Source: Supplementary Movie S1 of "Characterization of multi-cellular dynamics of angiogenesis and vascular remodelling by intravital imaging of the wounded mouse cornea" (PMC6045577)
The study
The authors place three surgical sutures in the cornea of adult mice, which makes blood vessels grow into this normally vessel-free tissue, and image the living, anaesthetised animals to follow vessel growth, remodelling, blood flow and permeability.

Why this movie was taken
It shows what bright-field imaging can record in the new vessels, alongside the fluorescence imaging used elsewhere. One grey-scale bright-field panel, no fluorescent marker, day 9 after suturing. Red dashed lines outline new vessels; white arrows, drawn along one vessel edge, refer to leukocytes. The genotype is not stated for the movie; the matching figure uses tamoxifen-treated Cdh5(PAC)-CreERT2:R26R-eYFP mice (eYFP in endothelial cells, not seen here). No drug treatment is mentioned. The printed clock runs from 0 to 11 s; the methods give one bright-field image every 109 ms. The scale bar appears to read 25 µm. The animal is alive, so whole-field shifts or focus changes are possible.

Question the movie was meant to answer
Can leukocytes be seen in the new corneal vessels, and how, if at all, do they move relative to the vessel wall and the blood flow?

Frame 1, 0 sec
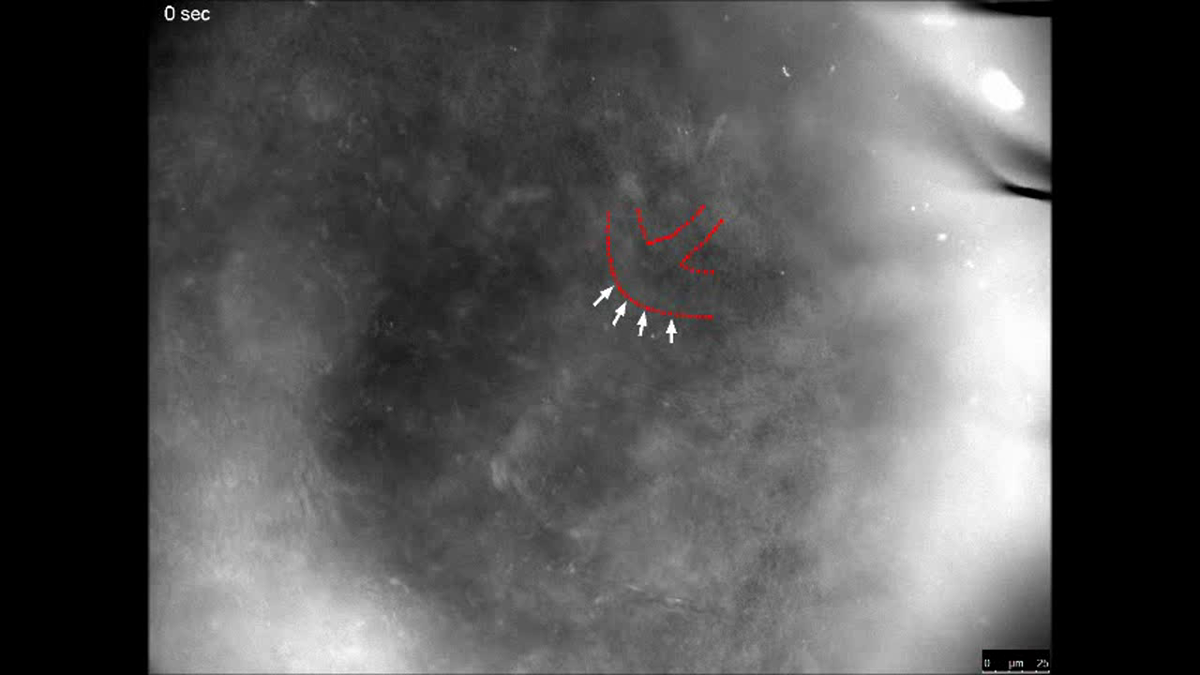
A normal cornea stays clear and free of blood vessels, its stroma nourished by tears, aqueous humour and the vessels of the limbus at its rim. Sutures injure and inflame it, and in this model VEGF from epithelium and recruited macrophages is known to draw endothelial sprouts in from the limbus, which join, open lumens and carry blood. By day 9 the outlined vessel has formed a junction: three limbs, roughly 8 to 17 µm wide by the scale bar, meet at a curved outer wall. Those calibres suit capillaries or small venules, where a leukocyte fills much of the lumen and is easily pushed against the endothelium.

In inflamed venules elsewhere, endothelial selectins catch leukocytes so that they roll far slower than the red cells, before integrins arrest them. The movie asks whether new corneal vessels support this; a frame every 109 ms should separate slow wall-bound cells from fast flow.

At time zero I cannot pick out a leukocyte with confidence beside the arrows, and one still cannot show flow or its direction. The unlabelled stroma around the junction is mottled and hazy, probably from oedema, infiltrating cells and disturbed collagen, although out-of-focus tissue contributes. Adhesion must therefore be judged from motion.

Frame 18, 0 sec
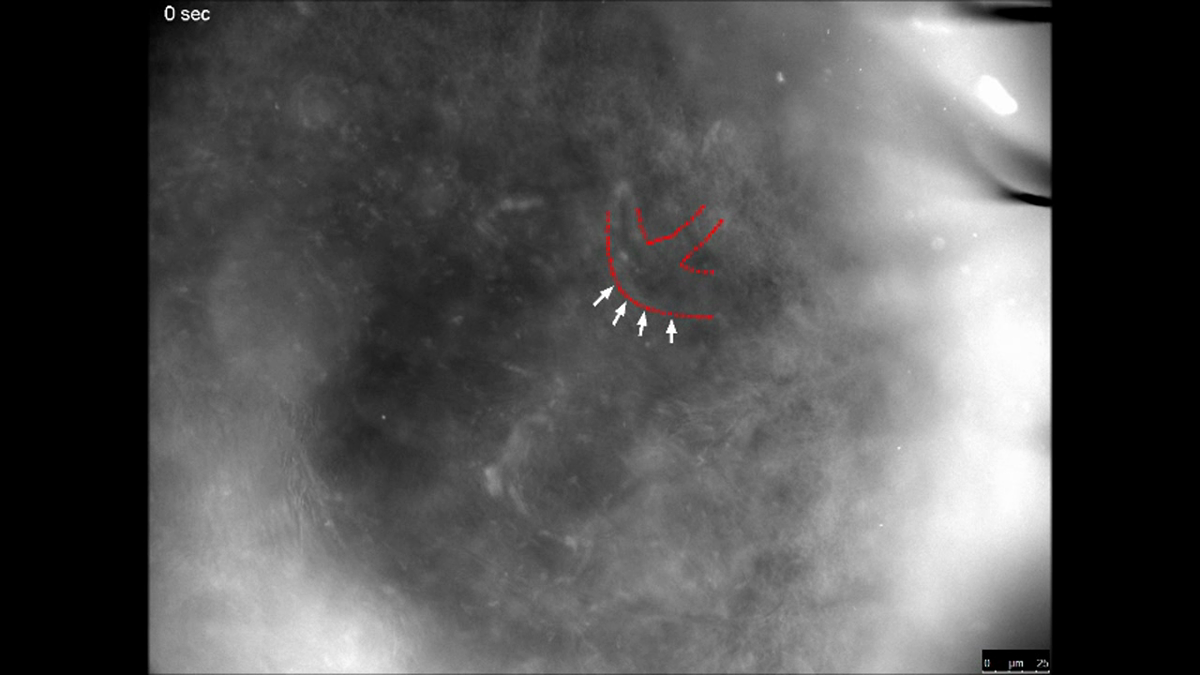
The living cornea is settling from a displaced position: the whole stroma slides back together by about 4 µm, quickly at first and then more slowly, while the drawn outlines stay put. That is how elastic tissue would relax after being pushed, most likely by breathing or eye movement. Sharp bright specks beyond the vessel blur into rings as fibrous stromal texture elsewhere comes into view, so the focal depth changes too. This displacement belongs to the tissue and is not evidence of cells migrating or of blood flowing.

A pale, rounded body lies in the limb that runs down to the first arrow, inside the lumen close to the outer wall. That suits a leukocyte, whose bulk and nucleus give it contrast in unstained tissue, though an endothelial nucleus or nearby stromal cell is possible. It gains about 2 µm along the wall, toward the first arrow, on the stroma just above it. This hints at slow rolling, but the changing focus makes so small a step insecure.

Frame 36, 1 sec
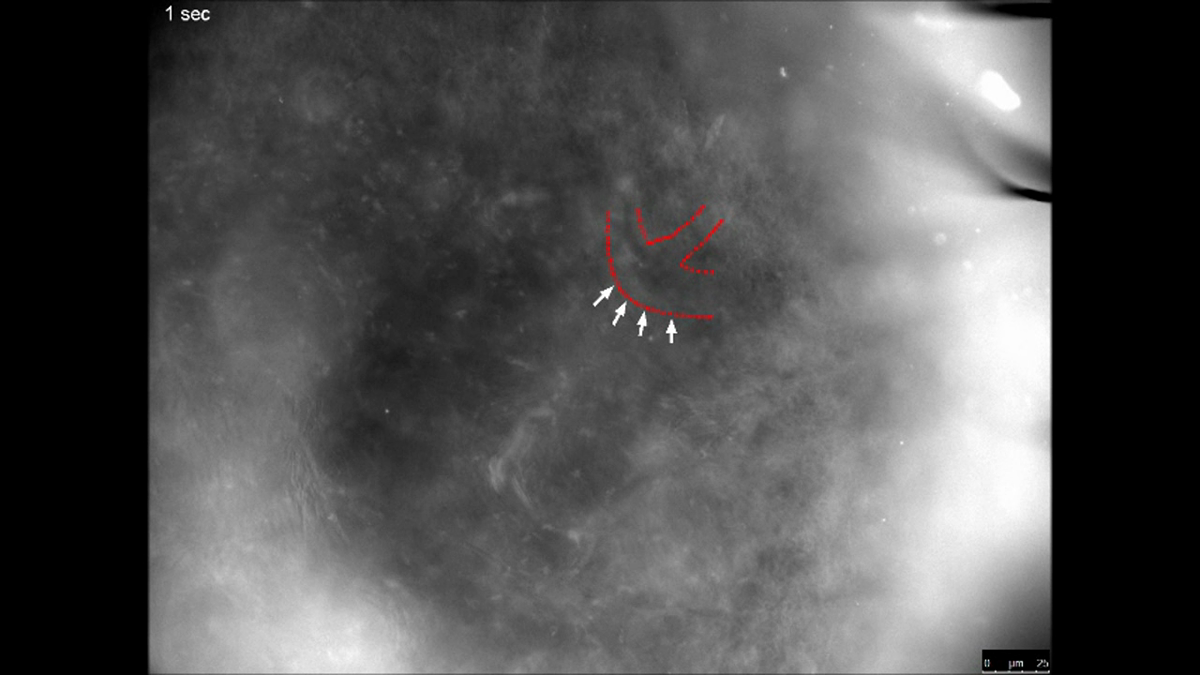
The pale body beside the outer wall keeps creeping toward the first arrow, which makes a slowly rolling leukocyte more likely than a fixed nucleus. While the stroma is almost still, for most of this second, the body gains about 1.5 µm on its surroundings, and about 2 µm in all, so its speed is again near 2 to 3 µm per second. In other tissues leukocytes can roll much faster, at about 57 µm/s in ear venules of healthy mice (PMC7700516), so a body moving this slowly is easily mistaken for a stationary one.

The cornea then makes a quick stroke. The stroma jumps as one by about 4 µm and the focal plane returns toward its starting depth: blurred rings beyond the vessel tighten into specks and the fibrous texture softens. The slide seen before was therefore the slow recovery from an earlier push of the same kind. Breathing would give this shape, though one stroke cannot rule out eye movement. The body dims with the change of focus but is not lost. No red-cell stream is resolved.

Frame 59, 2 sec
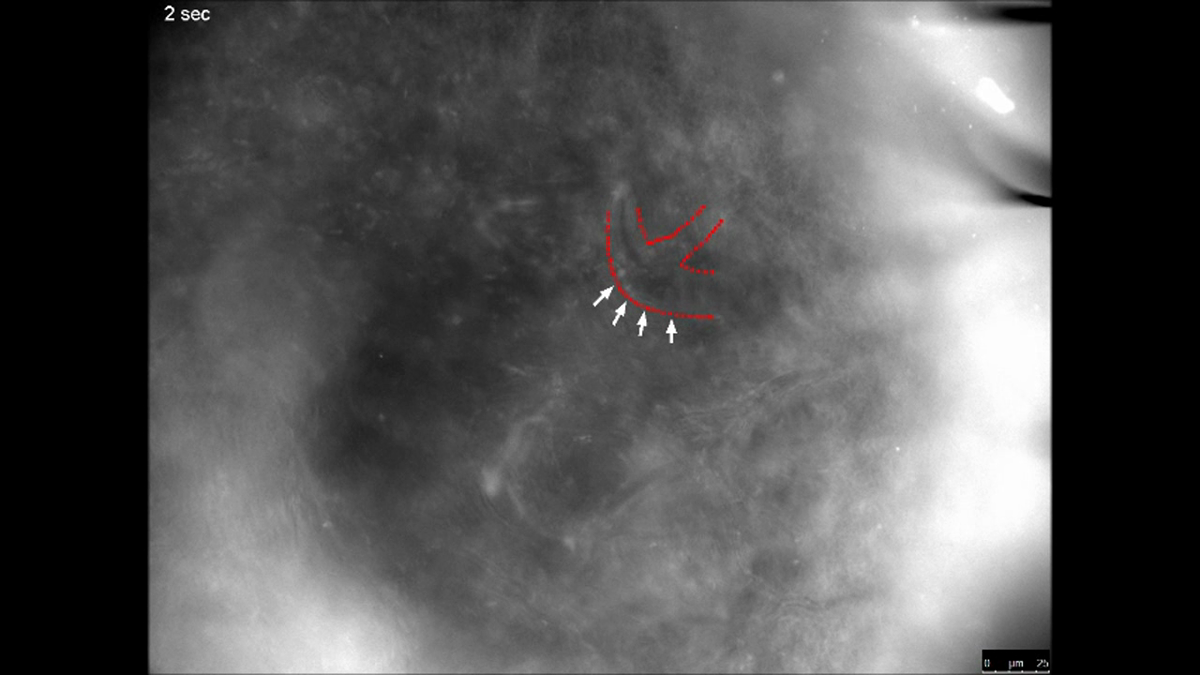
A leukocyte probably rolls slowly down the outer wall here: the pale body in the descending limb advances about 3.5 µm in one second relative to the stroma and ends about 3 µm short of the first arrow. Other pale material just beyond that arrow keeps its place, so the whole view is not simply sliding. At about 3.5 µm/s the body is far faster than patrolling monocytes crawling in small vessels, at about 10 µm per minute in healthy lung (PMC8485030), and suits a cell braked against flow by short-lived adhesive bonds.

The cornea meanwhile recovers from the stroke, sliding back together by about 3 µm, mostly in the first half. The recovery brings the vessel's depth into focus, specks beyond the vessel soften, and fibrous texture sharpens below the junction. The limb above the first arrow shows a darker core with paler margins, probably lumen and vessel wall; haemoglobin could add to the darkness. No red-cell stream is resolved.

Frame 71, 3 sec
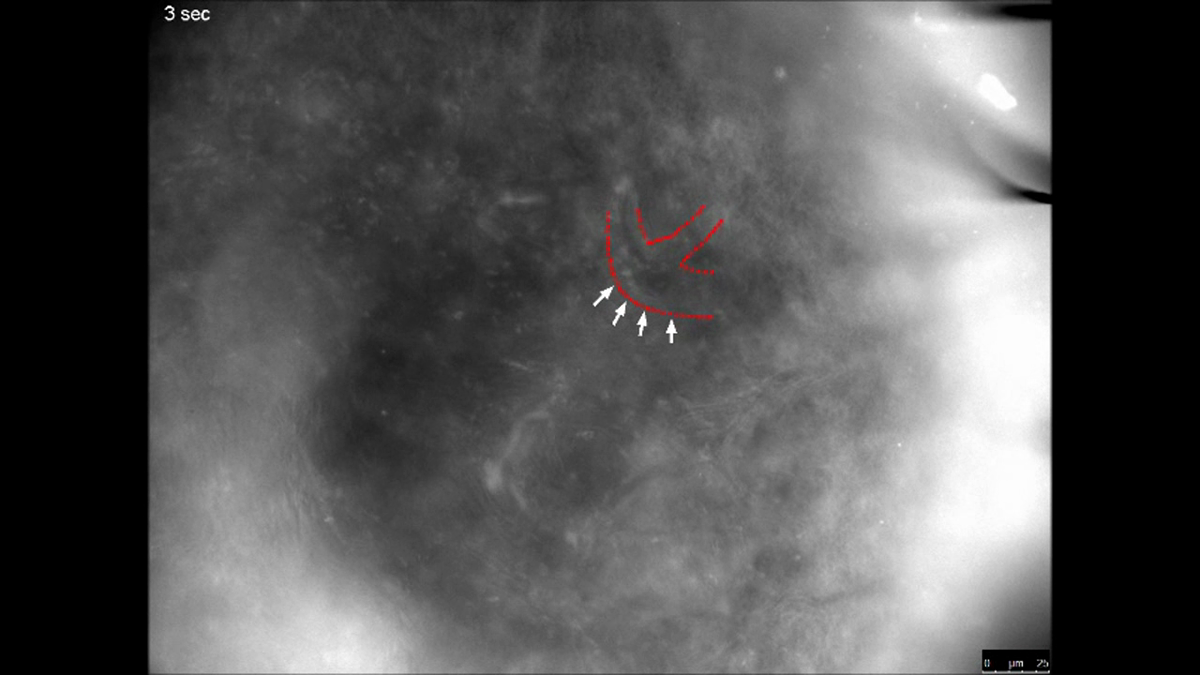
The rolling body is carried through a corneal stroke without losing its course: it gains a further 2 µm along the outer endothelium, at nearly 4 µm/s, and comes to within about 1 µm of the first arrow. Before and after the stroke it lies on the same line of advance. A cell that let go would have been swept off, and a nucleus in the wall would have stayed with the tissue, so a leukocyte held to the endothelium by breaking and re-forming bonds fits best. The bonds themselves cannot be seen.

The stroma first holds the deeper focal plane, with fibrous texture sharp below the junction, dips back by about 1 µm, then jumps by about 5 µm and starts to recover. This is the second full stroke, about 1.4 s after the first, which favours breathing. The specks beyond the vessel come into focus with it, then soften again by the end. The descending limb keeps its darker core and paler margins.

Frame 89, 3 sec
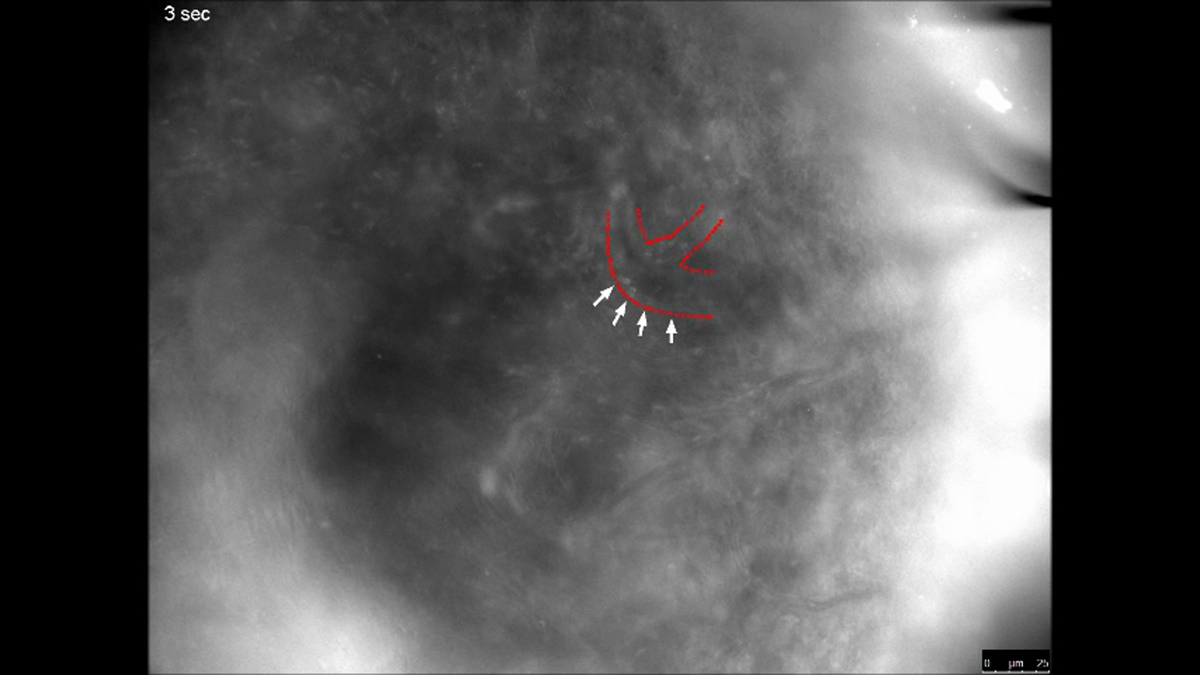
Two probable leukocytes now roll one behind the other along the outer endothelium. The body followed down the limb passes the first arrow, gaining about 2 µm at roughly 2.5 µm/s, and a second body becomes distinct about 4 µm ahead of it, gaining a similar amount at about 3.5 µm/s. Stromal landmarks slide back by only about 2 µm, mostly in the first half, so tissue movement does not explain it. Slow rolling of this order is known elsewhere: neutrophils on E-selectin with ICAM-1 roll at about 1.5 µm/s in flow chambers (PMC5098908).

The vessel is probably perfused. Once the tissue is nearly still, the brightness of the limb's core and the junction changes from image to image more than the stroma around them, as it would if red cells passed too fast to be followed at 109 ms per image. Single red cells are not resolved, so this gives neither the blood's speed nor its direction.

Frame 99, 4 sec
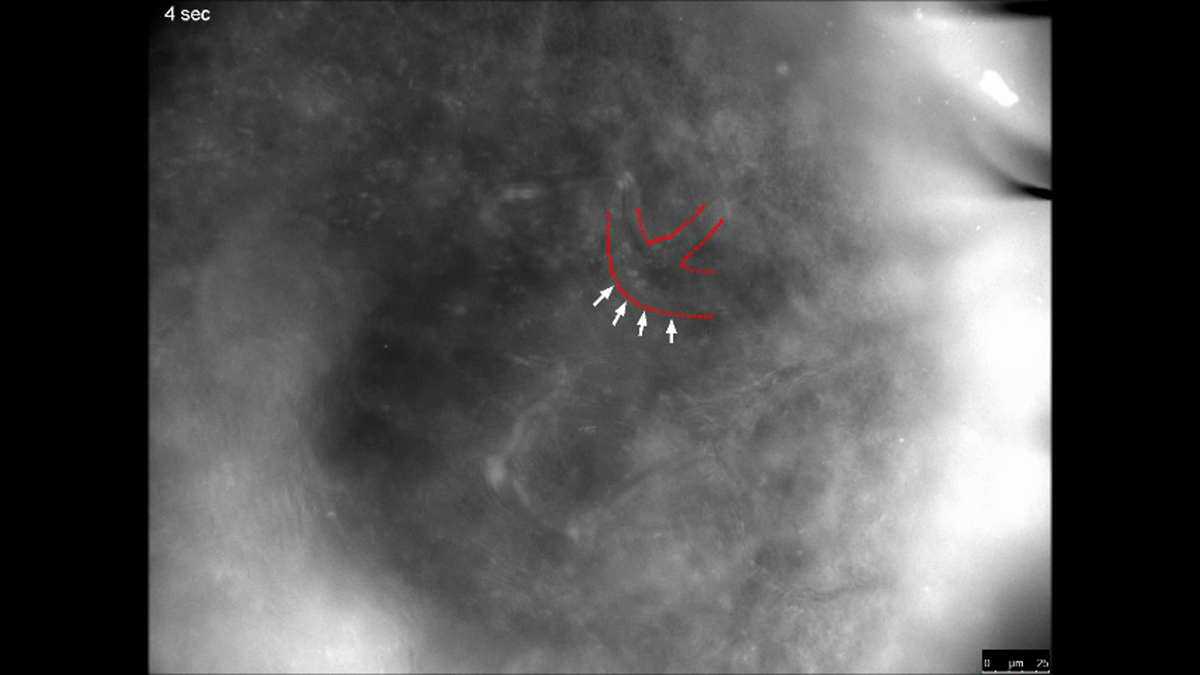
Both rolling bodies slow down as the cornea carries the vessel through another stroke. Each gains rather less than 1 µm along the outer endothelium, a pace near 1.5 to 2 µm/s, with the rear one just past the first arrow and the other nearing the second. So small a gain is close to my error, but it continues the same direction. Slowing would follow if more bonds held each cell or if shear fell locally; the movie reports neither.

The stroma is nearly still at first, dips back slightly, then shifts together by about 4 µm and settles. The bodies now lie farther from the drawn wall because nearby tissue has moved in the same direction by a similar amount, so they have not detached. The descending limb, with its dark core between paler margins, can be traced slightly beyond the drawn outline, which supports a continuous vessel. Individual red cells in it remain unresolved.

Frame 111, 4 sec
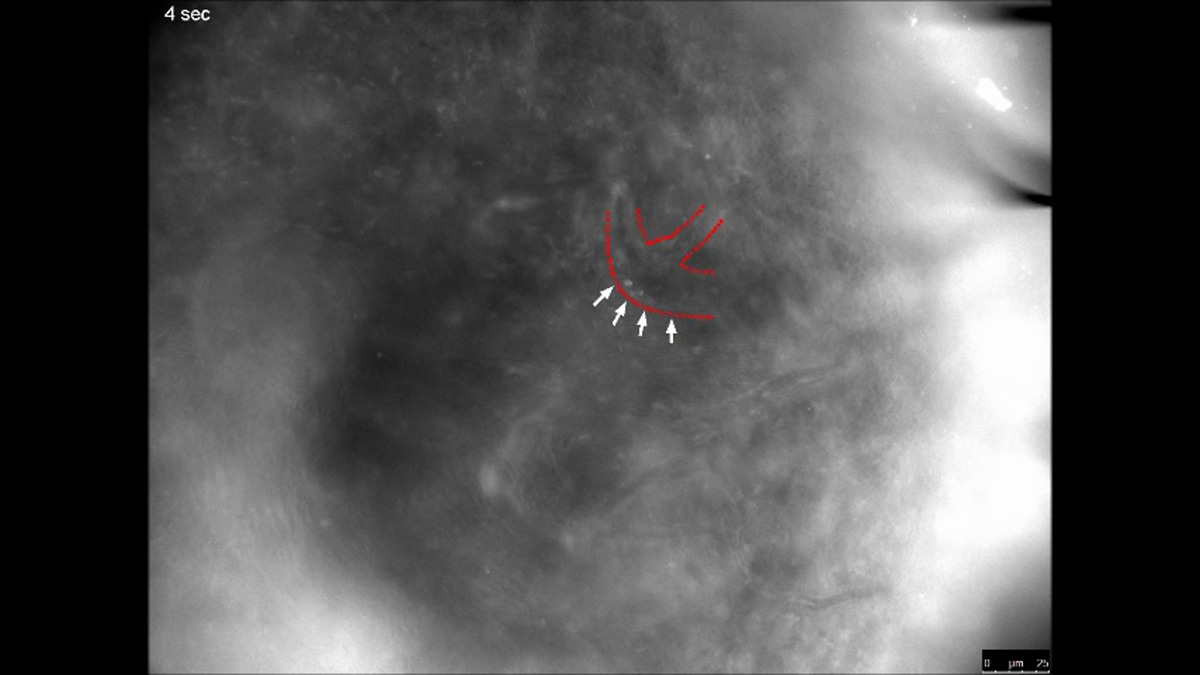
The two rolling leukocytes draw apart, as expected if each is braked by its own bonds. The front body passes the second arrow, gaining about 2 µm at nearly 4 µm/s, while the rear one gains under 1 µm and stays between the first two arrows; the gap between them widens from about 4 to 5.5 µm. Simple tissue movement or stretching of one fixed wall structure would not readily give this.

The stroma recovers by about 4 µm over the interval, toward the lower part of this wall, and both bodies sharpen as the vessel returns to focus. Each bright spot is only about 3 to 4 µm across, smaller than a whole mouse leukocyte, so it may be just a refractile part of one. Farther from this wall, small pale bodies also move through the junction away from the descending limb, so travel is not confined to the marked endothelium. Red cells are too fast or too faint to follow.

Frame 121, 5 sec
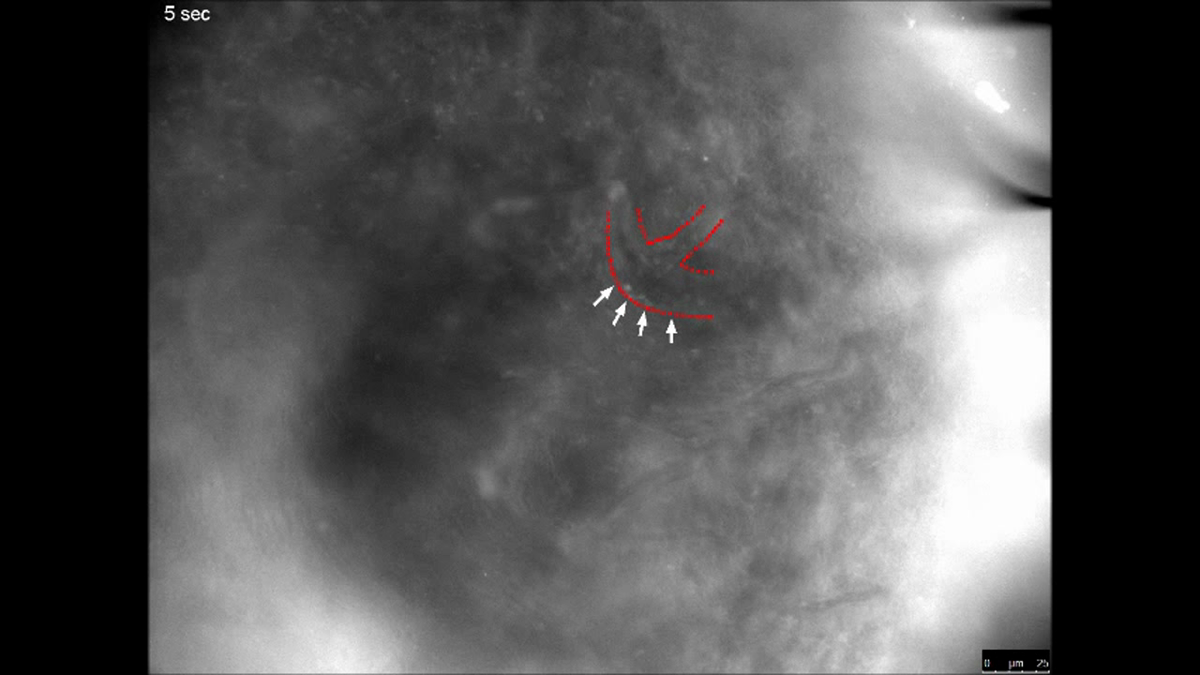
Slow rolling continues while the tissue is nearly still. The rear body gains about 1 µm and the front one about 1.5 µm along the outer endothelium, at roughly 2 and 3 µm/s, against a stromal drift of only about 1 µm. They now lie between the first and second arrows and between the second and third. Steps this small are hard to see by eye, but they extend one steady line of advance, which firm arrest or fixed endothelial nuclei would not give.

Beyond the fourth arrow another small body moves away from the junction at about 10 µm/s, several times faster than the two on the curve. It may be held by fewer bonds or meet more shear. Its direction agrees with theirs, so blood probably leaves the junction through this limb. The fibrous stroma softens slightly as focus shifts. Single red cells stay unresolved, though the lumen still flickers more than its surroundings.

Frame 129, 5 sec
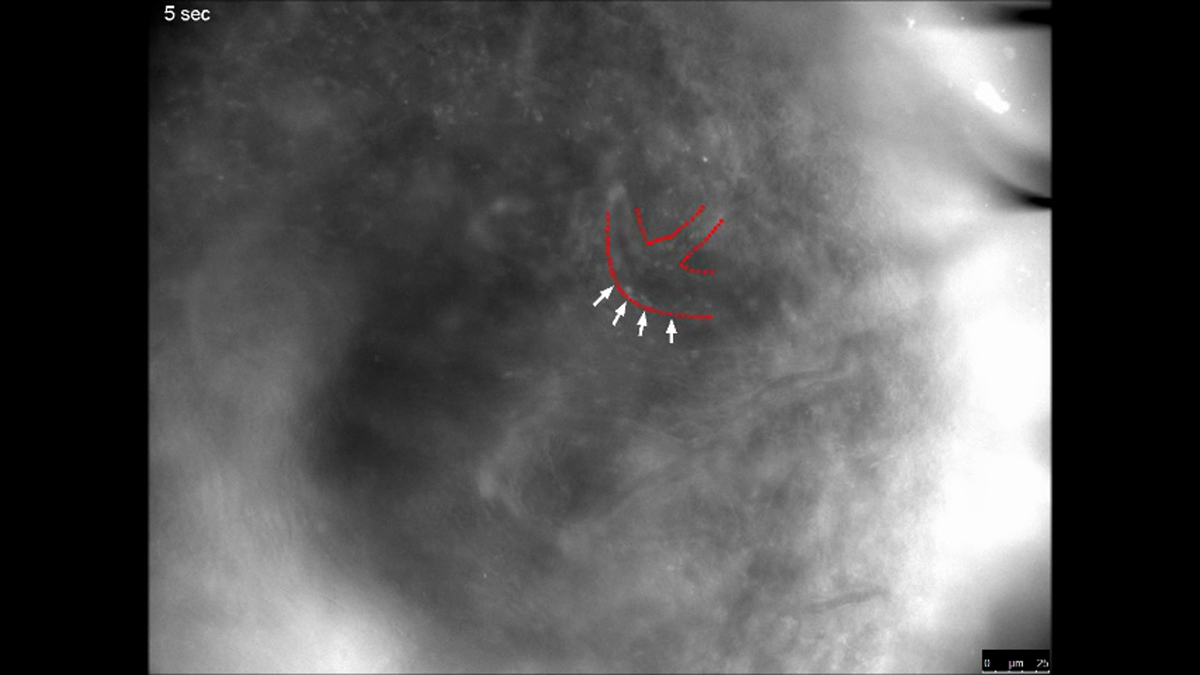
Both leukocytes keep rolling, but slowly: each gains only about 0.6 µm along the endothelium in a third of a second, just under 2 µm/s, while the neighbouring stroma moves by less than 0.5 µm. A step this small would not prove motion by itself, yet it lies on the same line as the steps before it. Integrin-held arrest is less likely, because arrested cells would not keep advancing, though bound integrins can slow rolling and could contribute. Rolling at tens of micrometres per second is excluded for these two.

The faster body in the limb beyond the fourth arrow moves on by a few micrometres, still away from the junction, so cells in the same vessel travel at different speeds. The cornea changes depth at the end, probably as the next stroke begins. Fibrous stroma sharpens below the junction and the descending limb again shows a dark core between pale margins. The bodies fade with that refocusing, so dimming is not detachment.

